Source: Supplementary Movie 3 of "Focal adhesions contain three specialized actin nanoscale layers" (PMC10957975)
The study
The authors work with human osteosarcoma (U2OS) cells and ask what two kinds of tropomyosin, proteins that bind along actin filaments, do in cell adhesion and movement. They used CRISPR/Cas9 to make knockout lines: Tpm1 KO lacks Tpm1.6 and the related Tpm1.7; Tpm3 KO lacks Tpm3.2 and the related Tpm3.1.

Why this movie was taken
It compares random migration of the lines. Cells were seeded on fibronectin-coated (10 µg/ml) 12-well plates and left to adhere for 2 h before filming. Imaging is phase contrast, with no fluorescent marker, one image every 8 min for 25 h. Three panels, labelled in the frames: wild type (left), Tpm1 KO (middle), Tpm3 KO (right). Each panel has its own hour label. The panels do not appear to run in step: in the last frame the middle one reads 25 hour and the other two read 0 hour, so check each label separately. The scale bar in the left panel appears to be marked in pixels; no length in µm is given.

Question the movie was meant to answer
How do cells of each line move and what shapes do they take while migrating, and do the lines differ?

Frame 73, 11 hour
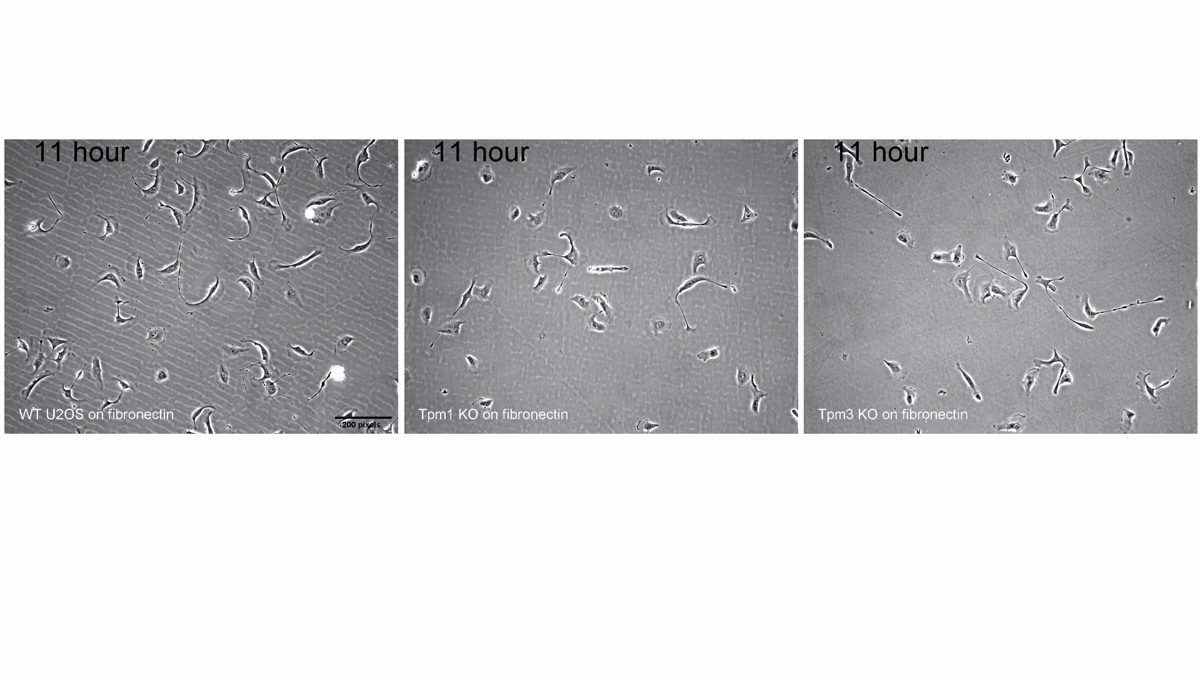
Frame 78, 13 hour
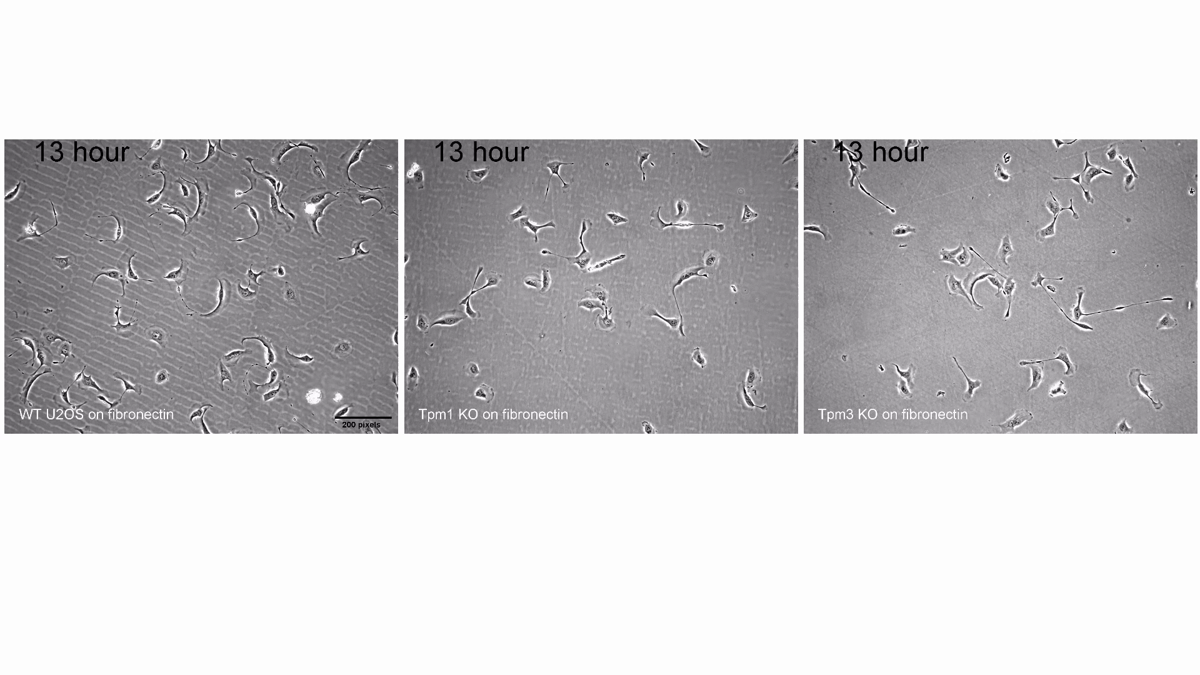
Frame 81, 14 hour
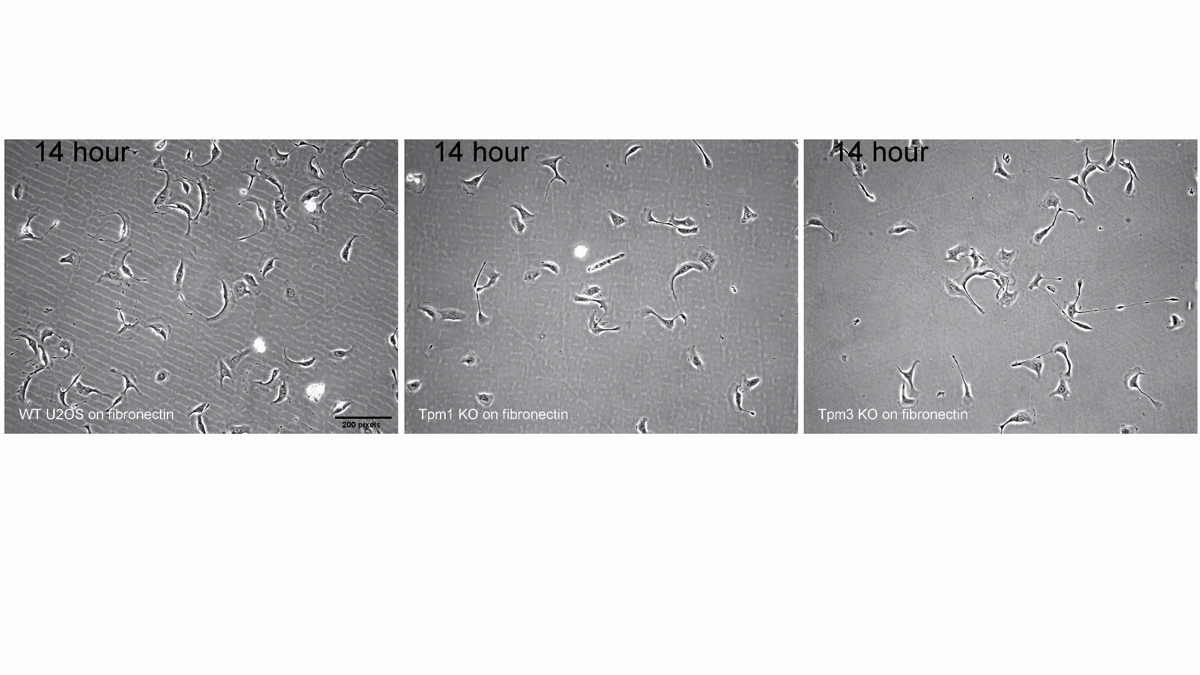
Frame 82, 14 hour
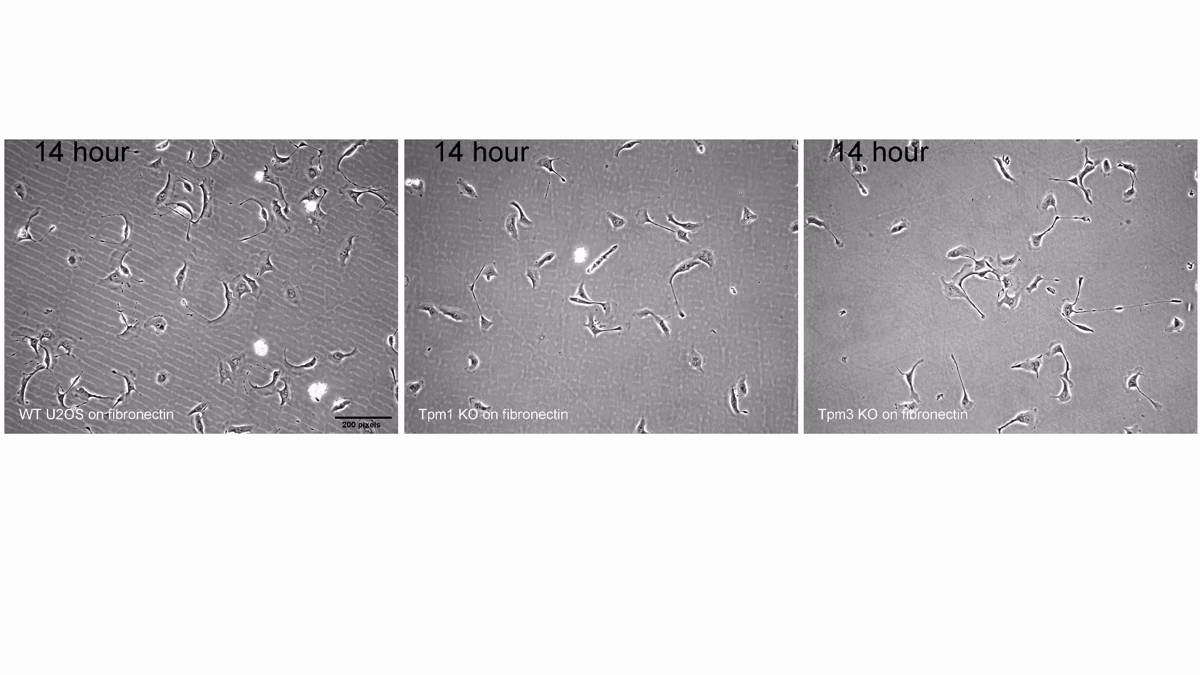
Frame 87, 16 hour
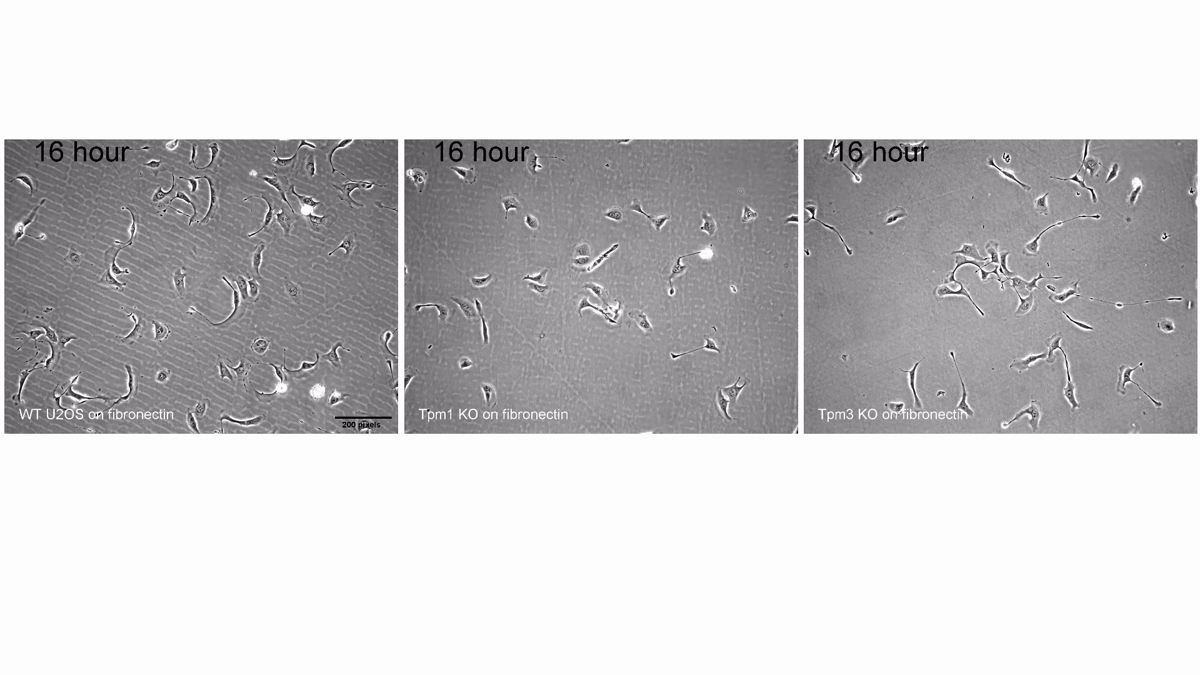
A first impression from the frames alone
One process is drawn out from both ends, then its far end reverses while a middle bead stays nearly fixed. From about 9 to 15 hour the far end creeps outward as the body goes the other way. From about 15 to 21 hour the main bead hardly shifts. From about 22 to 25 hour the far swelling comes back and the thread shortens but survives. A passive tail should have a fixed foot and only shorten at release. This looks more like a cell with two competing motile ends, or an attached motile fragment, joined by a thread with its own anchors along its length. The fixed bead suggests local adhesion. That loss of Tpm3.1/3.2 causes this is a guess, since this is one cell.

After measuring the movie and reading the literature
Long cell tail crawls away, then reels back
The far end of one cell's very long tail moved away from its own cell body for about eight hours, then turned and crept back past a bead that had stayed still for about ten hours; two other hand-picked tails, one from a different mutant line, gave clearly measurable out-and-back movement.

What is missing comes first. This movie has no marker for actin, adhesions or nuclei, so it cannot show why a tail end advances or what holds a bead. Its hand-picked tails give no frequencies per line. A claim that loss of Tpm3 causes the behaviour is not supported.

What is seen is clear for one cell. At about 7 h a spread Tpm3 knockout cell sends out a fan-tipped process. Its tip advances at 6.4 +/- 0.15 display px/h until 15 h (R2 0.99), while the body travels the other way and a thread about 114 px long is drawn out. Fixed marks move no more than 1 px along this axis. The main bead stays within about 1 px from 11.5 to 21 h, and a smaller bead is fixed for about 5 h. The tip turns at about 16 h, not 22 h as the first reader wrote, and comes back at 7-8 px/h over nine hours, taking up the beads as it passes. The return is noisier (residual 5.4 px), with one apparent step that is at least partly a detector fault. Attachment to the original body cannot be followed after about 21 h.

The best reading is a cell with two fronts, one of which stops and is withdrawn. Fan as lamellipodium, beads as adhesions and contractile return are inferred. A bead could instead be pearling of a tense tube.

Of nine tails picked by eye, both phases fitted well in three: two of six Tpm3 knockout, one of two Tpm1 knockout, and not in the single wild-type tail. Four had weak, failed or unfitted returns, and one Tpm3 knockout spindle never reversed. The Tpm1 knockout tail advanced at 3.0 px/h with a fan, touched another cell, rounded up and returned at 14.6 px/h, so contact may trigger the turn. An automatic thread count put wild type highest, against a Tpm3-specific excess, but its background makes the count unreliable.

The paper reports long tails and failed retraction and cites this movie; its Fig. 3 tracks nuclei, not tails. I found no mention of outward tip motion. Supplementary Fig. 4g was not viewed. The three other movies opened are one-hour TIRF views that cannot test this. The nearest paper opened describes dendritic cells whose competing protrusions pull until they rupture into motile pieces. What remains new is modest: one well-measured tail in adherent U2OS cells that advances, turns and passes fixed beads.

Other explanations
1. Passive tail with a fixed foot, or drift: against it, marks move <=1 px in x and the tip goes 47 px away from the body. Likelihood 0.03 for the outward phase. For the return phase, ordinary slow tail retraction is not a rival but part of the account.
2. Separate whole cell touching the thread: the process grows out of one cell between frames 58 and 66, with no cell seen arriving or dividing; images are half an hour apart. 0.05.
3. Detached autonomous fragment: thread is continuous with the body in the outward phase. Severance after about 21 h cannot be excluded. 0.15, late phase only. Spindle B, which separated at about 14-16 h and moved off from about 18.5 h, shows that separated pieces can move, but which part held the nucleus is not visible.
4. Elastic recoil: a return spread over about 9 h argues against it; the apparent 12 px step near 16.5 h leaves some room for a partial release. 0.08.
5. Pearling of a thin tense tube rather than adhesion: not excluded for bead shape. Two beads fixed at once, and the main one still fixed after the tip turns, favour anchoring. Adhesion 0.55, inferred.
6. Reversal triggered by contact with a neighbour: contact seen for G, proximity only for A. Untested; 0.25 as the trigger in A.

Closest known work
Nearest opened: PMC7265309 (passages). Dendritic cells lacking microtubules fail to retract competing protrusions and can rupture into motile pieces; cells lacking Lfc become entangled and rupture. Same: competing ends of one cell and faulty retraction. Differs: amoeboid leukocytes in channels or gels. Left as new: in adherent U2OS cells on fibronectin, a tail end that advances, reverses and passes beads fixed in the laboratory frame, measured for one cell.
PMC10957975 (source; passages and Fig. 3 opened): same movie, long unretracted tails; no outward tip motion or reversal found.
PMC11524191 (passages): mDia1/3-deficient fibroblasts with many fronts and stable adhesions that prevent retraction; no single reversing thread in those passages.
PMC3522597 (abstract only): elongated tails with CD82. PMC7018976 (abstract only): model of beaded membrane nanotubes.
Searches for two-front or stick-slip mesenchymal cells gave no direct match; such competition in elongated cells is recalled as known, not checked.

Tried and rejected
Thread count per line: WT scored 0.81-1.06 threads per body, Tpm1 KO 0.72-0.76, Tpm3 KO 0.65-0.95. Taken at face value this speaks against more threads in Tpm3 KO; the WT striped background and curved edges probably inflate it, but this was not validated, so it cannot rank the lines. Tip fits: C return failed, D and H returns weak. A bead trace before 11 h followed the cell body and was left out. Tail E: my first version called it a passive contrast with a fixed foot; its tip in fact moves out at about 13-16 h, so that is withdrawn. Spindle B as a proven anucleate fragment: rejected, nucleus not resolved. Movie 6 as a test of adhesion under beads: no long beaded tail in the frames viewed. Micrometres: not given.

